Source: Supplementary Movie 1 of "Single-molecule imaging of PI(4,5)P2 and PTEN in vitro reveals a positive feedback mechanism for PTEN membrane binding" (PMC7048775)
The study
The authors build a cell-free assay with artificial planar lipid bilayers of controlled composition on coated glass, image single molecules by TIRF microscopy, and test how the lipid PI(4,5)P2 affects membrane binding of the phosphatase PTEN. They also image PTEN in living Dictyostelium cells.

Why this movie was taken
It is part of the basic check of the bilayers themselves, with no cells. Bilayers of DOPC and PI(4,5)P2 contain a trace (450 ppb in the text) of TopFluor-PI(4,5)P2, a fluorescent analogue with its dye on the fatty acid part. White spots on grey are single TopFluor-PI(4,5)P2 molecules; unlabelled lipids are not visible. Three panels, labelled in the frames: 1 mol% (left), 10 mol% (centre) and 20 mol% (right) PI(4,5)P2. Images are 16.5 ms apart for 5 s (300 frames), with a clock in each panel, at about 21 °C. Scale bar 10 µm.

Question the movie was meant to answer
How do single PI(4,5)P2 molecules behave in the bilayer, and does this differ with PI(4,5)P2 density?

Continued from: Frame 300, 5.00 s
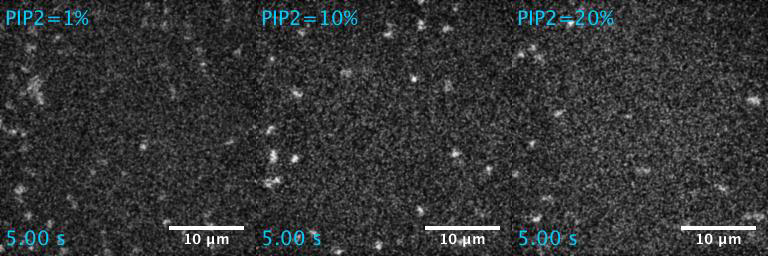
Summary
The system is a cell-free fluid membrane of DOPC and charged PI(4,5)P2, in which thermal collisions drive lipids sideways and a few labelled ones report the motion. From 0.02 s, tracers lie scattered at 1, 10 and 20 mol%. By 0.28 s they have rearranged in varied directions in all three bilayers, which fits diffusion rather than flow. Several hundred followed tracers give about 13 to 14 µm²/s at every density, near 1 µm per image; the true value is probably nearer 15 to 20, because fast, blurred lipids are missed.

Lipids often meet and part. At 10%, two probably merge and split twice between 0.78 and 0.98 s, and a double spot lasts from 4.12 to 4.17 s before separating. At 20%, a crowded patch at 2.35 s has spread by 2.40 s. One bright tracer at 20% can be followed for more than 1 s through slow and fast stretches, lingering from 1.28 to 1.50 s and then leaving. Loose groups also form and dissolve at 1%. Three molecules are truly immobile for a time: at 20% from about 0.15 to 0.38 s, at 10% from 4.18 to 4.55 s and at 1% from about 4.25 to 4.95 s. The interior of the 20% bilayer stays thin from about 2.07 s.

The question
The movie answers most of it. Single PI(4,5)P2 molecules behave as mobile lipids making irregular, reversing walks. Apparent diffusion coefficients are 13.5, 14.4 and 13.5 µm²/s at 1, 10 and 20 mol%, with overlapping uncertainties of about 1 µm²/s, so density from 1 to 20% does not measurably change mobility. This rests on one short movie per density, and differences of around 10% could be missed. No lasting tracer cluster or general arrest appears: groups disperse at 2.35 to 2.40 s, and lingering tracers move on by 1.60 s. Slow walks, passing groups and rare immobile molecules occur at all three densities. The movie cannot show clusters of unlabelled lipid.

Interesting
Three tracers stop dead, one per density, and at 10% a mobile lipid overlaps the fixed one at about 4.32 to 4.35 s and then leaves. That they are immobile is clear; the cause is not. Adsorption of a few labelled lipids to the support is known elsewhere (PMC12087848) and likely here, but free dye or a bilayer defect could look the same. Test by counting such events against dye dose and surface coating, and by imaging a bilayer without the tracer in the same channel.

Compact, lingering tracers and micrometre-long smears share each bilayer, yet one mobility is enough: simulated lipids with a single diffusion coefficient and motion blur give the same spread of steps. In bilayers on bare glass, the leaflet near the support moved over eight times slower than the other (PMC12087848); no such slow population stands out here. Moderate confidence, since small differences between leaflets could hide. Test by quenching dye in the outer leaflet.

The interior of the 20% bilayer falls from about 1.2 to 0.3 tracers per 100 µm² after 2 s, with tracers mostly near its borders. Interiors at 1% and 10% are also thinner than their surroundings, and the background is unchanged. Bleaching by stronger light mid-field with refilling from outside is the likeliest shared cause, with chance adding to the 20% case; exclusion by crowded lipid is not needed. Low to moderate confidence. Test by varying laser power and moving the illumination relative to the bilayer.

